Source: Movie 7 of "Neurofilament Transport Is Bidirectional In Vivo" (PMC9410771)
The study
The authors dissect nerves from hThy1-paGFP-NFM mice, whose neurons express low levels of neurofilament protein M tagged with photoactivatable GFP. They switch on the fluorescence in a short stretch of myelinated axons with 405 nm light and follow it over time, comparing ages, nerve locations and a metabolic inhibitor treatment.

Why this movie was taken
It is the sciatic nerve example, from an 8-week-old male, for comparison with the more distal tibial nerve. The excised, desheathed nerve is kept at 37°C in flowing oxygenated saline. Single-panel spinning disk confocal view, greyscale; bright signal is activated paGFP-NFM. Individual neurofilaments are not resolved. Proximal is left, distal is right. Activated segments were 40 µm long; no scale bar. Images every 30 s for 30 min; clock is minutes:seconds, with zero 1 min after activation. Some photobleaching occurs and is not corrected in the raw images.

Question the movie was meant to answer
What happens over time to the activated fluorescence within and on either side of the activated segments?

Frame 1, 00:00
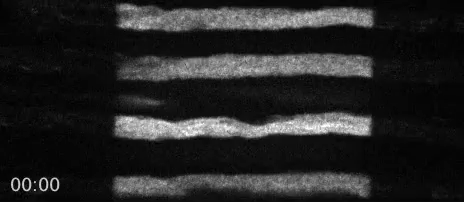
Four large myelinated axons cross the field, each carrying a freshly marked population of neurofilaments: long, space-filling polymers that run along the axon and help set its calibre. The neurons make these proteins in the cell body and ship them outward. Other work shows that motors move individual filaments along microtubules in brief, fast bouts, in both directions but with a net anterograde bias, separated by long pauses, so the population advances slowly.

Activated paGFP-NFM fills each axon's width almost continuously, as expected for densely packed filaments. The dark spaces between axons are probably mostly myelin and other tissue without activated tag. A short, faint sliver beside the third bright axon is probably another axon only partly in the focal plane.

One minute after activation, the ends of the marked segments are still steep and the flanks nearly dark. Freely diffusing subunits should already have blurred these edges, so most of the tag is probably in polymer, and most filaments have not travelled far.

The experiment now asks how filaments exchange with their unmarked neighbours. Departures should dim the segment while arrivals brighten the flanks, with more signal distally if anterograde movement dominates; bleaching would dim the segment without feeding the flanks.

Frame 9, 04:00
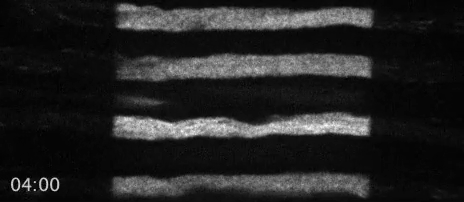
The marked neurofilaments stay where they were, as expected if nearly all are paused at any moment. After four more minutes, all four axons keep steep segment ends within about 0.2 µm of their starting places, and the brighter lengthwise band in the third axon persists. The network is therefore not sliding distally as a block, and the sharp ends strengthen the case that most of the tag is in polymer.

The stillness of the ends is itself informative. In tibial nerve, filaments were estimated to move in bouts of about 5 s, taking the speed as 0.5 µm/s, which is only a few micrometres per bout, and such movement blurs the ends of an activated stretch in both directions [PMC10035772]. In the companion tibial recording from a male of the same age, the ends are already softer and the flanks brighter at this time. Here neither has happened: the flanks remain nearly dark, and their faint streaks were there from the start. The segments dim by only 3 to 6%, which bleaching could explain, so no exchange, and no distal bias, can be seen yet.

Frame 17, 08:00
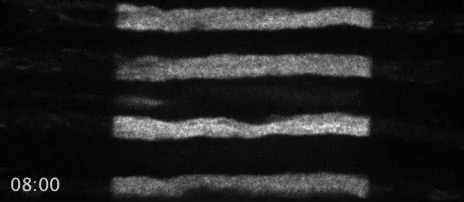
The marked neurofilaments still show no visible redistribution, so most have probably remained paused or made only very short net movements. In all four axons the segment ends stay steep, and the third axon keeps its brighter lengthwise band, whose finer grain flickers too much between images to follow.

The lack of bulk movement can be put in numbers, although the test is still a weak one. Radioisotope labelling gave an average neurofilament rate of about 0.12 mm per day in distal mouse sciatic nerve [PMC10035772]. If the whole network advanced together at that pace, it would move about 0.7 µm distally in eight minutes. Instead both ends of each segment lie 0.1 to 0.3 µm proximal to where they began, a shift small and shared enough to be tissue drift.

The segments have lost about 9 to 13% of their signal, and the flanks show no clear gain on either side. The more telling observation is that the ends have not blurred, because short, independent movements in both directions would soften them even without a net shift.

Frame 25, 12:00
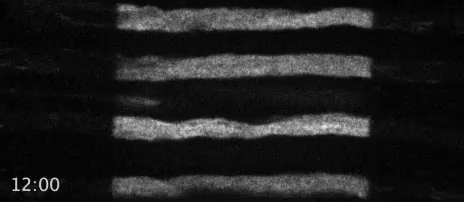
The marked neurofilament populations continue to hold their positions while they lose a further 6 to 9% of their signal, for a total of 15 to 21%. The loss in this interval is greatest in the first and third axons. The segment ends stay steep and the flanks show no clear gain.

This pattern helps in weighing the causes. If filaments were making mostly short moves, the ends should fade and soften first and the adjoining flanks should brighten, because filaments near the middle must travel about 20 µm to escape. The outermost few micrometres have instead faded no faster than the middle. Such dimming is most easily explained by bleaching. Long runs could draw filaments from throughout the segment and spread them thinly, but they would have to be much longer than the few-micrometre bouts estimated in tibial axons [PMC10035772].

The axons also keep their calibre and outlines, without beading or swelling, so there is no gross sign of degeneration. Intact shape does not show that the axons have the ATP that transport needs.

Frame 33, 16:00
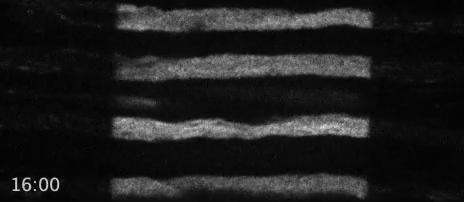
The marked neurofilaments again show no distal displacement, so most are probably still paused or have moved too little to resolve. At 0.12 mm per day, the rate reported for distal mouse sciatic nerve, a network moving as one would have advanced about 1.3 µm since clock zero. Instead most segment ends lie 0.2 to 0.4 µm on the proximal side of where they began, and every segment has kept its length. Neither end has softened clearly more than the other, so the images give no hint of a directional bias.

The axons lose another 6 to 10% of their signal without a matching rise beside the segments, which favours bleaching over export. A faint streak in line with the second axon, on the proximal side, is becoming brighter while the marked filaments fade. It lies about 14 µm from the segment, was present from the start and stays in place, so it is unlikely to be a group of arriving filaments. A small focus change could brighten it, but so could a rise in the natural fluorescence of an organelle such as a mitochondrion.

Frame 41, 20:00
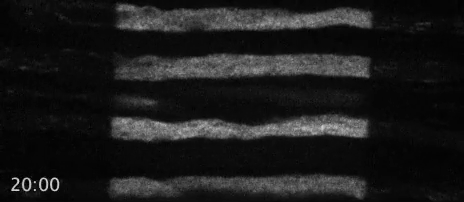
The marked neurofilaments remain in place through another four minutes, and landmarks inside the segments largely support what the ends have shown. The dim notch along the first axon's margin stays put, as does a narrow dark cleft in the proximal second axon. The paler proximal stretch of the second axon also persists, but it has faded less than the rest: it began at about 70% of the brightness of the middle and is now nearly 80%. Mixing of filaments could even out such a contrast, but the axon's steep ends do not blur, so a slight change in focal depth is likelier.

All four segments shift slightly proximally, both ends together, by up to about 0.25 µm. Independent axons would hardly move in unison against the expected anterograde bias, so this is probably tissue drift.

The segments lose another 7 to 11% of their signal with no broad gain in either flank. The streaks in line with the second axon proximally and the first axon distally do grow brighter. A rise on both sides, confined to small fixed structures while the tag itself fades, suggests increasing organelle autofluorescence more than neurofilament export.

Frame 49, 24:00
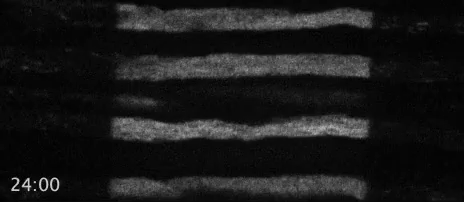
The marked neurofilaments stay in register for another four minutes. A network advancing as one at 0.12 mm per day would by now have carried both ends about 2 µm, yet all four axons keep steep ends with no brightening of the axoplasm beside them. The tiny distal offset of some ends since the last view, at most 0.2 µm, is in the opposite sense to the earlier shift, which fits tissue jitter better than transport.

The steep ends also speak to the filaments themselves. Neurofilaments can be many micrometres long in other work, so the light probably marked only part of those straddling each boundary. Straddling filaments that moved would carry marked stretches out and draw unmarked ones in, and subunit swapping along them would also blur the boundary. Neither has happened to a visible extent. Another 9 to 13% of the signal goes, for a total loss of 33 to 45%.

The flanking streaks are meanwhile becoming brighter and shorter, breaking toward separate spots. Elongated mitochondria that fragment or round up would look like this, and their flavin autofluorescence rises under metabolic stress [PMC10035772], so the tissue may be running short of energy.

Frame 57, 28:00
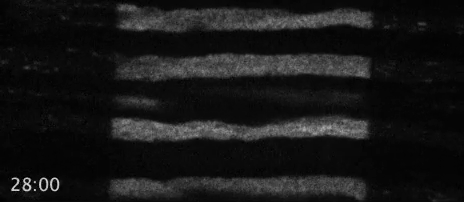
The marked neurofilaments end this interval much as they began it, with no redistribution that the eye can resolve. A network advancing together at 0.12 mm per day would by now have travelled about 2.3 µm, yet all four axons keep both ends steep and none has moved distally by more than a small fraction of that.

Fixed ends alone argue against a sliding network but not against balanced traffic. Balanced traffic should still blur both ends and feed both flanks, as the companion tibial recordings show. Here the axoplasm beside the segments has not brightened on either side, so active exchange of either kind appears to be very low.

The spots proximal to the second axon and distal to the first are now clearly brighter and rounder than the streaks they came from, while the marked segments have lost 38 to 52% of their signal. Focus alone would not readily explain this opposite trend, since the axon outlines have not sharpened together. Mitochondria rounding up and gaining flavin autofluorescence under metabolic stress are the likelier cause, although no mitochondrial marker was used.

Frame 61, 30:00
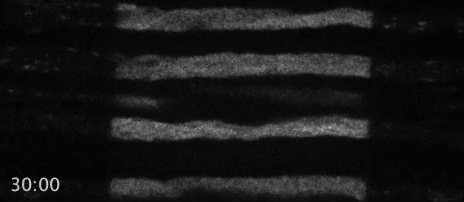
The marked neurofilaments finish half an hour of recording still in place, with little sign of transport in either direction. At 0.12 mm per day, a network moving as one would have advanced about 2.5 µm since clock zero. Instead, every axon keeps steep ends within about 0.7 µm of where they began, and most of that small offset is proximal. Steady distal sliding is therefore well below the expected rate.

The limit extends beyond the network as a whole. In healthy tibial axons, about 40% of marked neurofilaments had left a 5 µm window by 30 minutes, blurring both of its ends [PMC10035772]. Exchange on that scale would have softened these ends and brightened both flanks, even though the window is longer, and neither is seen. Very sparse, long-range export could still pass unnoticed.

The segments lose another 3 to 4% over these two minutes, about the pace of the preceding interval in the slower-fading axons. The bright spots beside the first and second axons persist in place, rounder than the streaks seen at the start. Fixed filaments together with brightening, rounded organelles would fit axons short of ATP, in which transport is known to stop.

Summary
Neurons ship neurofilament polymers from the cell body into their axons, where the polymers pack the interior and help set calibre. In other work, motors move individual filaments in short, fast bouts between long pauses, with a net anterograde bias; the movement needs energy and stops when glycolysis is inhibited [PMC10035772].

At 00:00, activated paGFP-NFM marks segments of four large myelinated axons. Through 08:00, 16:00 and 30:00 the segments keep their length and steep ends, so most of the tag is probably in polymer that is paused or immobile. Sliding together at 0.12 mm per day, the rate reported for distal mouse sciatic nerve, would have carried them about 2.5 µm distally; instead their ends shift by no more than roughly 0.7 µm, mostly proximally. The third and fourth axons also move sideways by up to about 0.5 µm, so this is probably tissue drift. The segments lose 41 to 54% of their signal, most easily explained by bleaching. The axons neither bead nor swell, but from about 16:00 faint streaks beside them brighten and round into spots, which may be mitochondria under stress.

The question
Within the segments, the activated fluorescence persists for 30 minutes, declining gradually while the ends stay steep (compare 00:00, 16:00 and 30:00). The loss differs somewhat along the second to fourth axons, in no consistent direction, so uneven focus is likelier than directional export. On either side, no signal spreads from the segments: apart from small fixed spots, the flanks stay level or fade.

This differs from the companion tibial recordings. In the 8-week-old male tibial nerve, the ends are visibly softer and the flanks brighter within 4 minutes. Even the recording filed as glycolytic inhibition spreads by 16 to 30 minutes. The movie therefore argues against bulk sliding and against exchange on the scale seen in those nerves, but one field cannot show that sciatic axons in general transport less. Very sparse export, and any directional bias, would need bleach-corrected measurements across many axons.

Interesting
1. The flanking streaks become brighter, rounder spots from about 16:00, while paGFP fades. The brightest spots roughly double above background, on both sides, without spreading from the segments. They are probably mitochondria that fragment or round up and gain flavin autofluorescence, which has been described in tibial axons after glycolytic inhibition [PMC10035772]. Confidence is high for the change, moderate for the cause. Mitochondrial dye, and imaging of non-transgenic nerves, would test this.

2. Sharp ends, dark flanks and brightening spots together resemble published glycolysis-inhibited tibial axons more than active ones. This nerve may have been short of ATP, sciatic transport may be unusually slow here, or this recording and the one filed as inhibited may have been exchanged. Confidence is high that the two recordings contrast, low on the reason. The original acquisition records, ATP imaging, or an inhibitor washout would separate these.

3. The proximal second axon has a narrow dark cleft that persists for the whole recording. It may be a compartment excluding neurofilaments, such as a mitochondrion, or an infolding of the axon surface. Its persistence fits little filament mixing. Confidence is moderate that it is a real structure, low on its identity. Mitochondrial and membrane dyes with focal stacks, or correlative electron microscopy, could identify it.

